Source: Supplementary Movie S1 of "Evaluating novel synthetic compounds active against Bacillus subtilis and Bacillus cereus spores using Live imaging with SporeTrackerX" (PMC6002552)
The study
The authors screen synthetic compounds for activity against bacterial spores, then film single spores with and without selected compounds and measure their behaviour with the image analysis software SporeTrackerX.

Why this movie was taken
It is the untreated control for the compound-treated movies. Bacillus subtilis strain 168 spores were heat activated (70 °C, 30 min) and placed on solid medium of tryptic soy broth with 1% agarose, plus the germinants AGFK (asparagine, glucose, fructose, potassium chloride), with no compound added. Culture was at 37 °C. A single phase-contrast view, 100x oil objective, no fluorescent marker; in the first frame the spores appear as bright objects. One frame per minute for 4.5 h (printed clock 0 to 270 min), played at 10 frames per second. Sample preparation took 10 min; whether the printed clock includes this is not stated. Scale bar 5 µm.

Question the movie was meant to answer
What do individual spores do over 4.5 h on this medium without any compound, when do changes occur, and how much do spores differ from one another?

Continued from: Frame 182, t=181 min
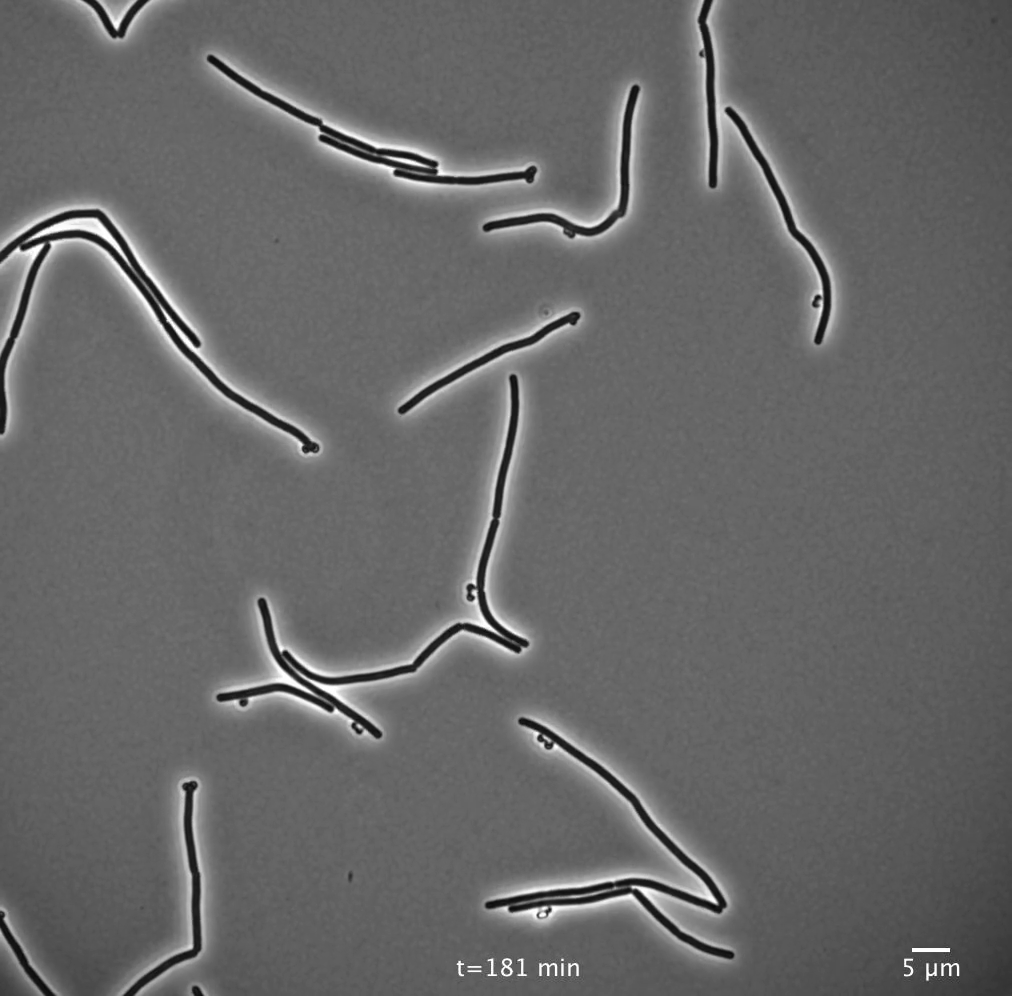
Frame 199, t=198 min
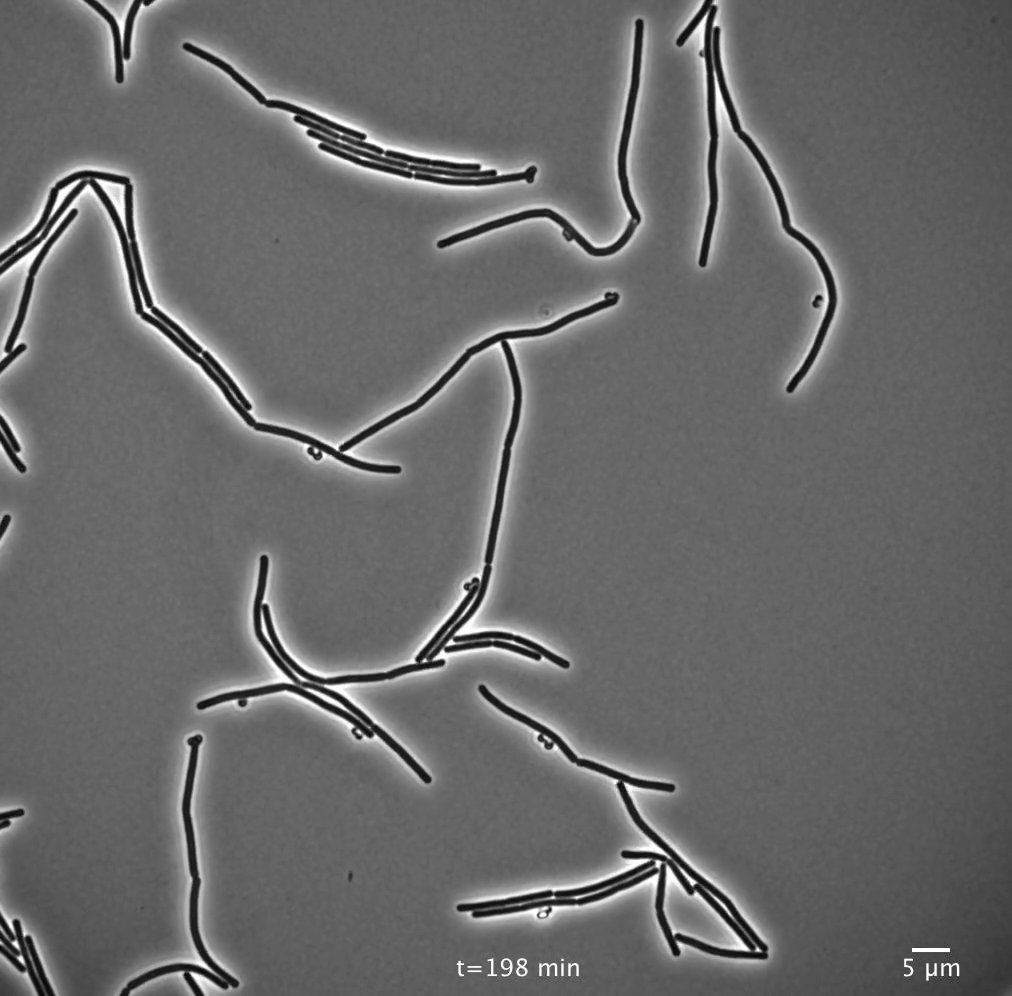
Division is now turning the older, longer chains into stacks of shorter ones, because growth continues while autolysins release more septa. In the upper lineage, new breaks and sliding ends leave several layers of cells side by side. At the central chain's fold the two parted ends keep sliding past each other; the joints behind them then fail at about 187 and 193, and the folded pair is pushed aside. The lower-right chain shows the sequence best: a hinge sharpens from about 187, folds through 195, then parts at about 196 as one new end moves out past the other. Compression probably helps tear septa already weakened by autolysins.

Growth shows no clear slowing. Three younger chains, still unbroken, lengthen about 1.5-fold in 17 min (for example 26 to 41 µm), doubling roughly every 26 min, close to the earlier rate. They develop hinges too, so their septa are probably just less mature.

Lineages increasingly obstruct one another: the central chain's pole meets a neighbour around 187–190, and the neighbour bends there. The left chain's pole grows past its coat, which stays nearly in place, whereas the upper chain's coat-bound pole remains fixed.

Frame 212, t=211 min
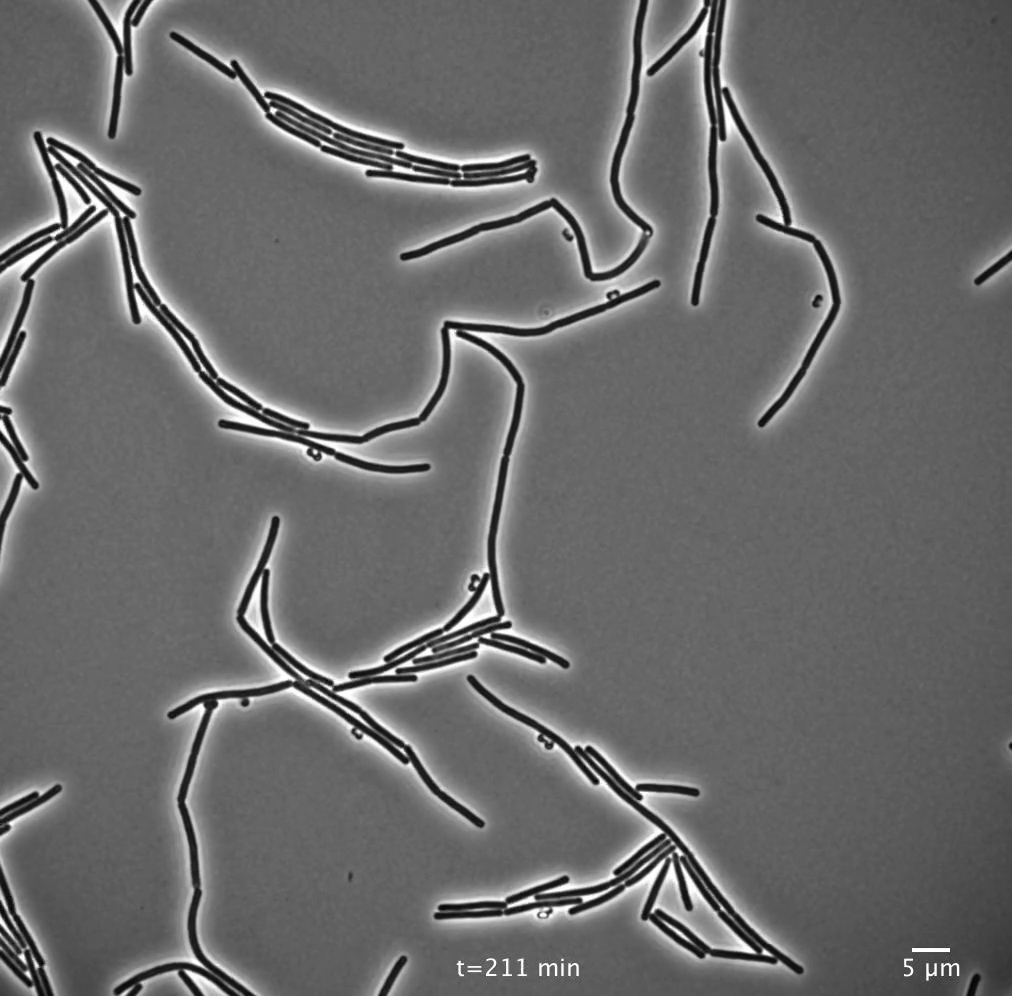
Division now reaches chains that were intact at 198 min, as growth stresses septa that autolysins have probably already weakened. Where the left chain lies beneath a lineage that grew in from beyond the field, the entering chain parts at its corner about 199, and the freed cells begin to cross. The left chain itself parts near its coat around 202–204, and its freed ends slide past each other. The right-hand chain first breaks by 204 and again by 211, while the upper-central chain only sharpens its hinges, so septal maturity still differs between lineages.

Contact adds load. With one pole blocked by the left chain, the bridging chain just below the upper-central one buckles into a tight corner, while its opposite pole pushes past its coat. At the lower left, a chain pole still carrying its coat advances about 5 µm and meets a neighbour around 207, so a coat can travel with its cell instead of anchoring it.

The coat-bearing piece of the left chain lengthens from about 20 to 28 µm, doubling roughly every 27 min. Crowding therefore changes the arrangement without clearly slowing growth. More cells also enter from beyond the field, probably other lineages.

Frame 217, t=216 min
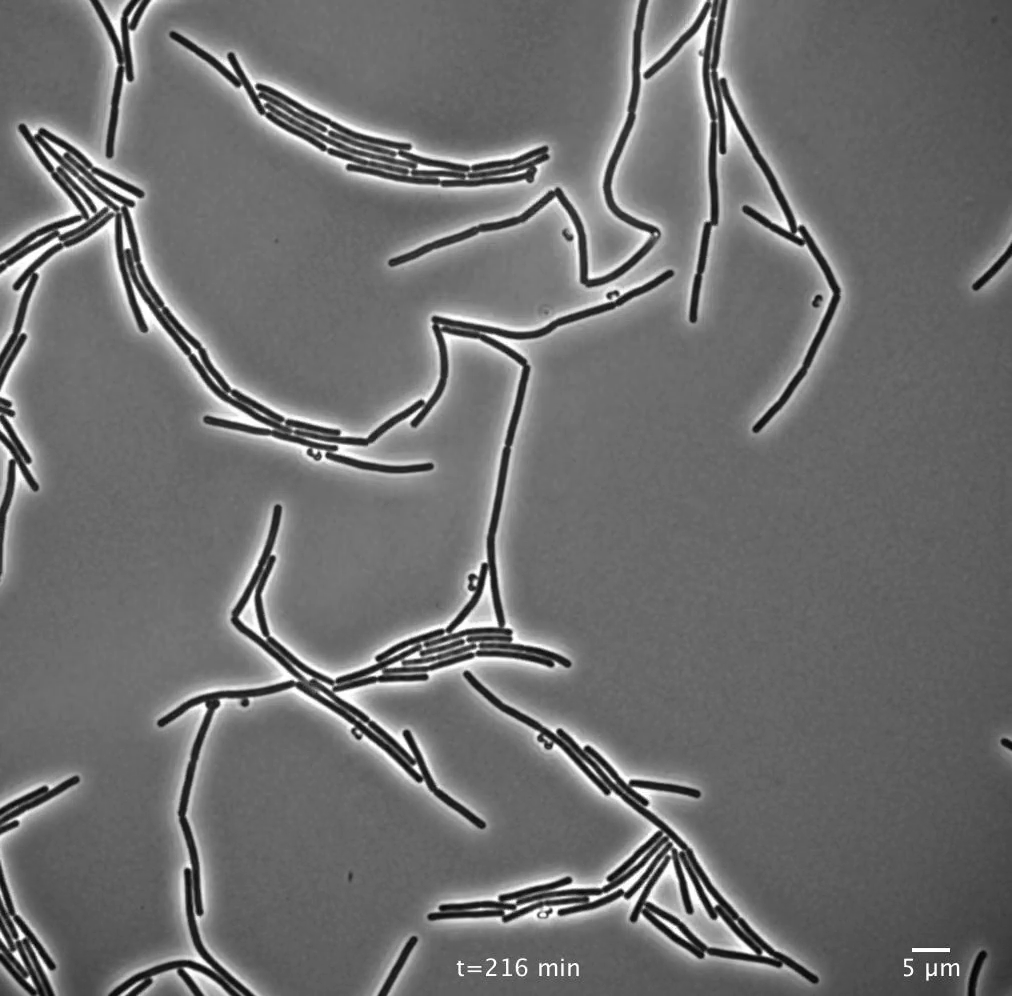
The growing chains are fragmenting at a quickening pace, as growth keeps loading septa that autolysins have probably weakened. Joints fail in at least five lineages within five minutes: the lower-left chain and a lower-central chain are offset by 212 min, the blocked arm of the bridging chain by 213, and, by 215-216, the left chain beside its coat and the right-hand chain at its hinge. Each joint goes from continuous to offset in about a minute. The ends then slide past each other more slowly, overlapping by about 5 µm in the lower-left chain, at a pace growth could drive. This suggests slow wall weakening followed by abrupt mechanical failure; at the left chain's joint a narrow notch had already been visible for several minutes.

The upper-central chain remains intact, but its bends sharpen into corners, probably at maturing septa.

Separation does not visibly slow growth. The two cells that part beside the left chain's coat together span about 31-32 µm, up from 28-29 five minutes earlier, while the coat stays put; this is consistent with insertion along the sidewalls, although five minutes gives only a rough rate.

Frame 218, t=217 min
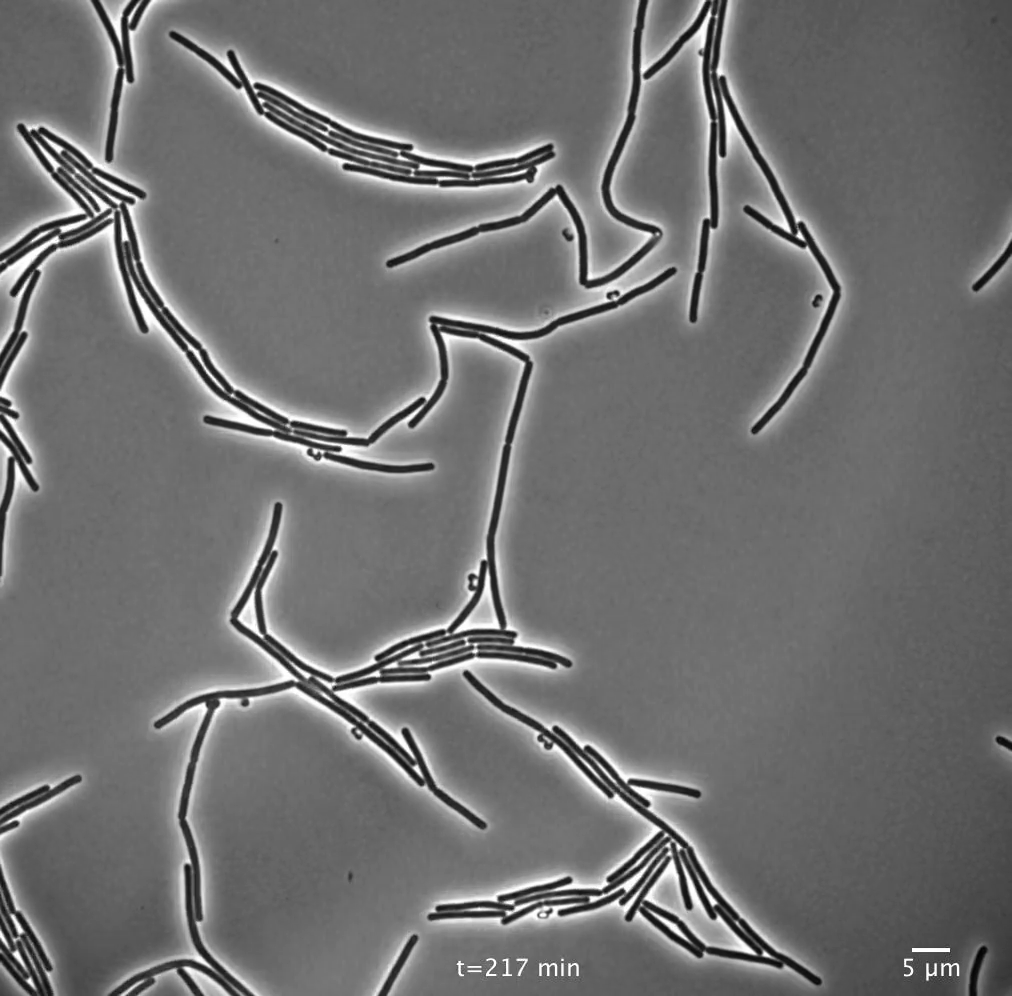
The lineages keep elongating, but no new joint clearly fails in this minute. Growth instead mainly widens separations that have already occurred. In the lower-left chain, the freed ends slide another 1 µm or so past each other, bringing their overlap to roughly 6-7 µm. One of the right-hand lineage's offsets increases by about half that, and the cells that have just parted beside the left chain's coat also slide on. At a doubling time near 25-30 min, a 27 µm piece should add about 0.6-0.7 µm per minute, so elongation on both sides of the break can account for this sliding without motility or stored elastic recoil.

The upper-central chain still holds at its corners, so its septal walls have not yet been cut enough to yield to the bending. Below it, the bridging chain's free pole advances about 0.5 µm while the shed coat beside it stays put, so this coat no longer restrains the cells.

One minute without a clear break does not show that separation is slowing.

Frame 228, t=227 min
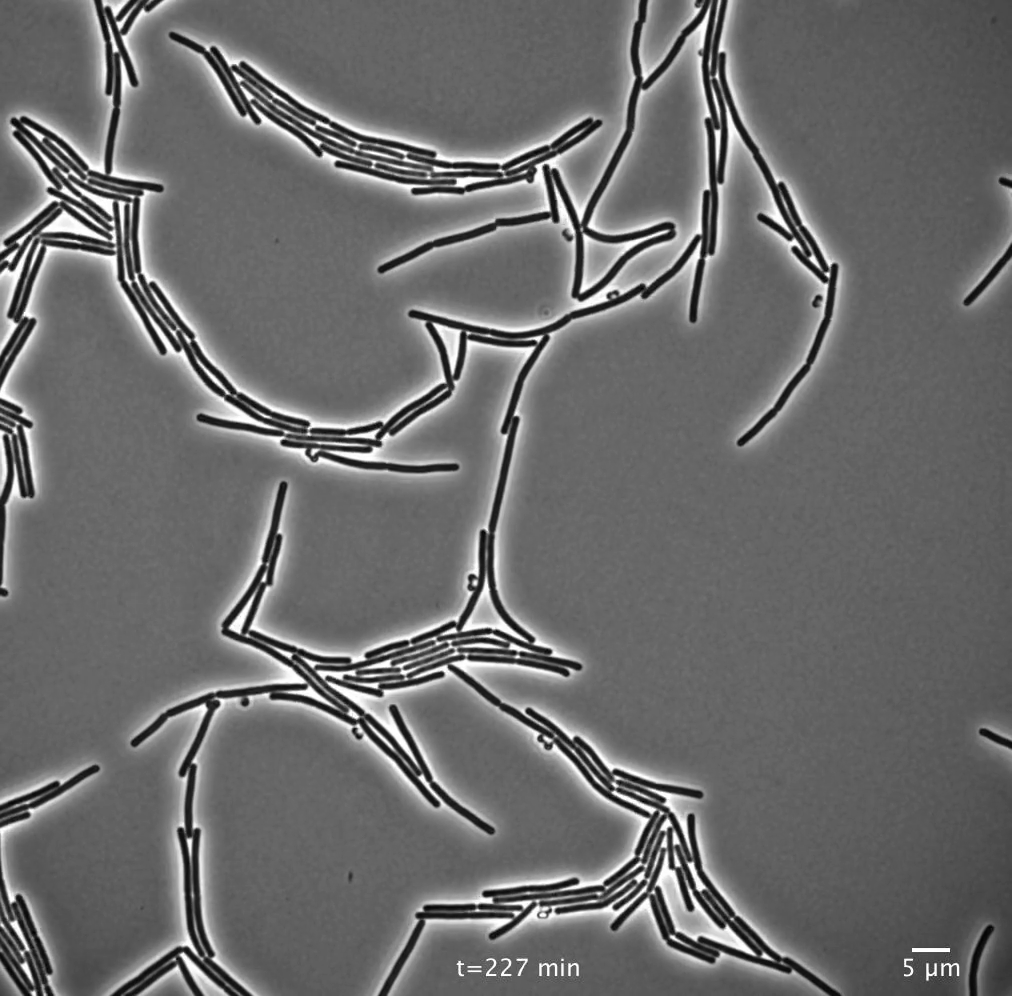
Weakened septa now give way even in the chain that had been holding. The upper-central chain's corners kept tightening, and by 225-227 min the sharpest folds until its two cells lie almost side by side, ends apparently offset. The chain's smooth curve also becomes a corner pressed against its own middle. Stored bending stress and maturing septa probably both contribute, with autolysins setting when each joint yields.

Contact triggers a similar sequence elsewhere. The bridging chain's free pole reaches the right-hand lineage by about 224, and its last joint is then sharply bent and offset by 227. The central chain's vertical arm, pressed against the bridging chain, parts at its top corner around 219 and is offset again lower down around 225. The lower-left chain gains a new break, and its older overlap grows from about 7 to 16 µm, still near the pace expected from elongation on both sides.

Two pieces lengthen about 1.25-fold in ten minutes, doubling in roughly 30 min. That may hint at slowing, but measurement error could explain it.

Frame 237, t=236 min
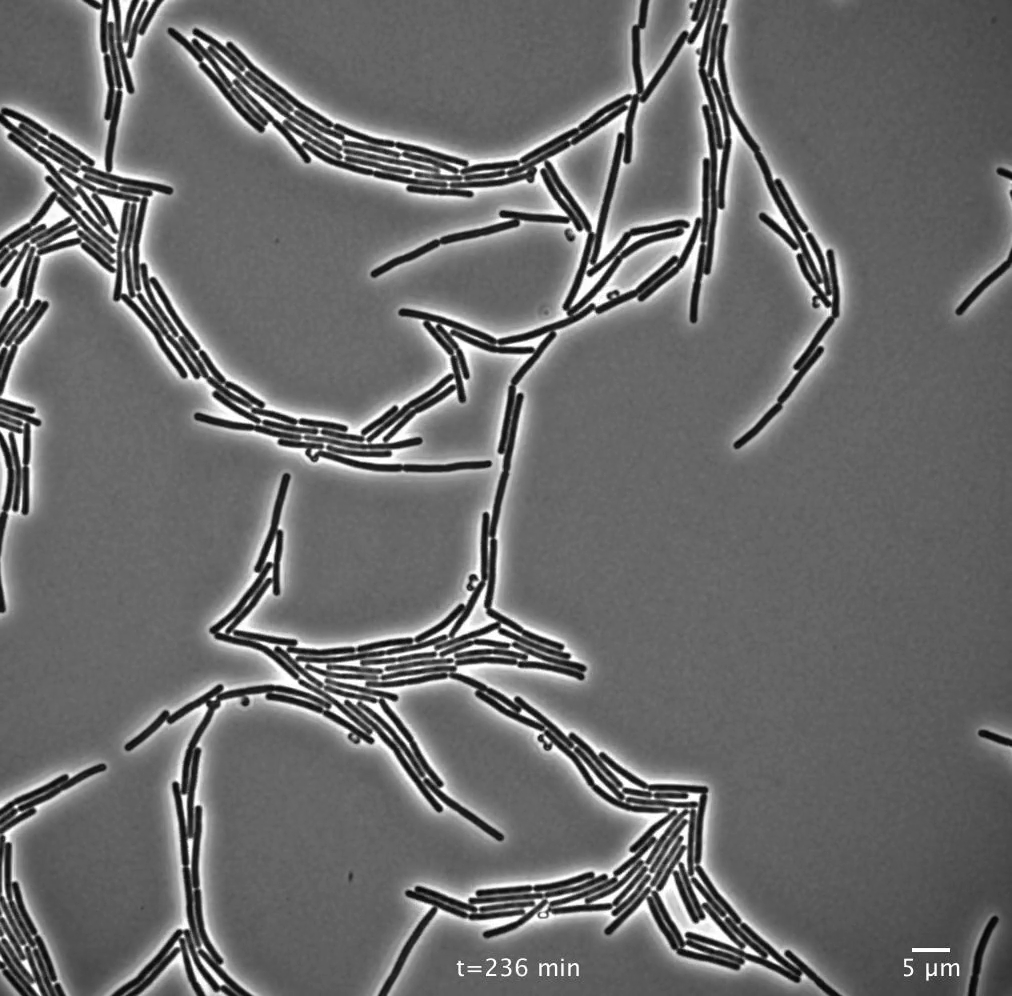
Elongation still loads the maturing septa, so breaks spread into chain sections that were intact at 227 min, including free arms. The right-hand arm beyond its coat offsets around 230 with nothing touching its tip, and the left-pointing arm of the upper-central group parts by about 232. Collision is therefore not required; autolysins have probably thinned these shared walls enough for growth against the agarose to finish separation. In the upper-central group the bent chain opens further into overlapping cells.

The vertical chain shows two stages at once. Its older break slides from about 2 to 7 µm of overlap, while the smooth curve near its coat sharpens into a corner by 232, probably at a septum. Not every corner is a hinge: in the lower-right lineage, two already separate poles meet at a right angle.

The upper arc's pole reaches a neighbouring chain by about 236, linking lineages further.

Across about 65 straight, unbroken cells, elongation doubles length roughly every 29-30 min, much as in the previous ten minutes. Growth is somewhat slower than in the early chains, but it shows no further slowing here.

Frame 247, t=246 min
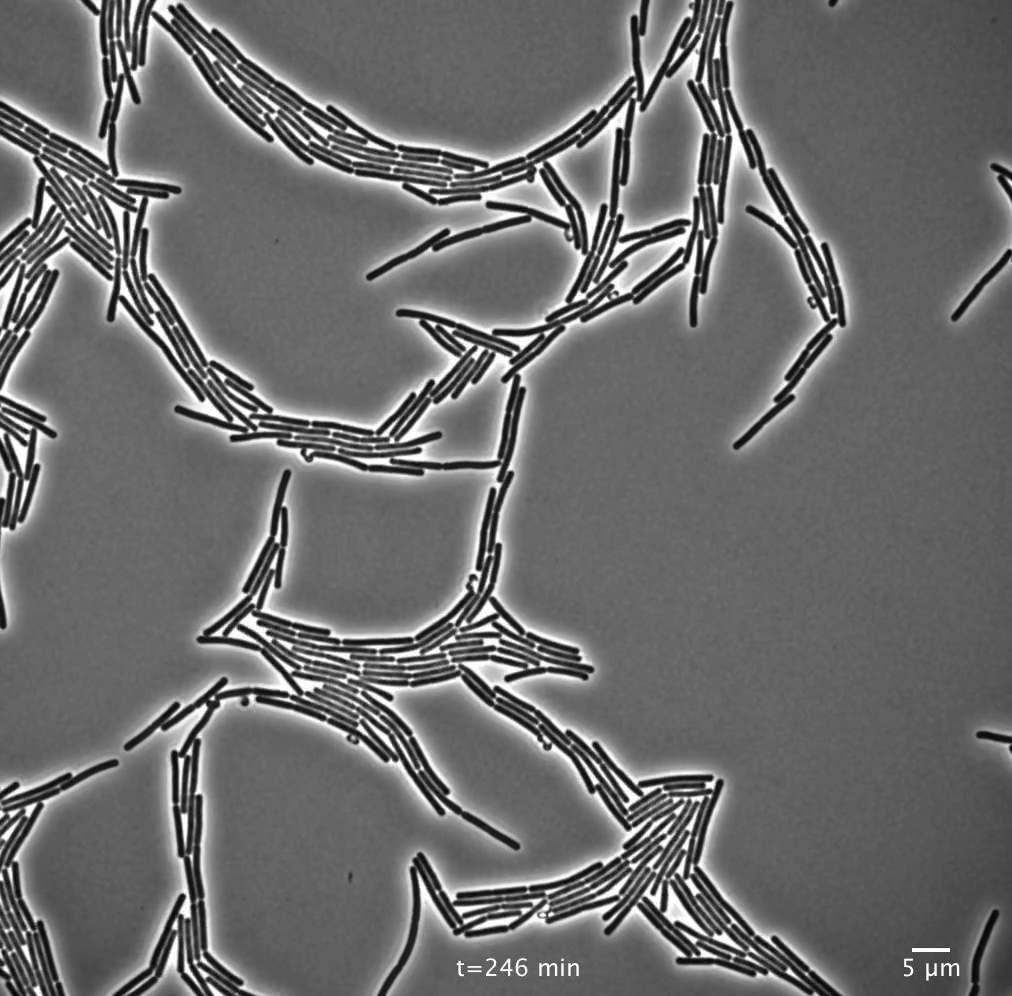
Growth continues, but in several free arms it now goes into sliding past neighbours rather than outward advance. The right-hand arm's tip barely moves in ten minutes while its broken joints overlap further. Autolysin-weakened septa probably act as release points, turning long chains into overlapping layers.

The left lineage's lower arm shows contact followed by separation: its pole meets the vertical chain by 238 min, and its joint is offset by 241, with about 4 µm of overlap by 246. Blocked elongation probably supplied the final load. The vertical chain also parts at its corner near the coat around 238, then higher up by about 244.

Growing neighbours also turn whole pieces. A short pair beside the left lineage's upper arm rotates into line with it, and an incoming cell pushes a lower piece steeply upright. Upper-central gaps begin filling with parallel rods.

The lower arm's terminal piece grows from about 11 to 14 µm, doubling in roughly 30 min, so further slowing is not evident.

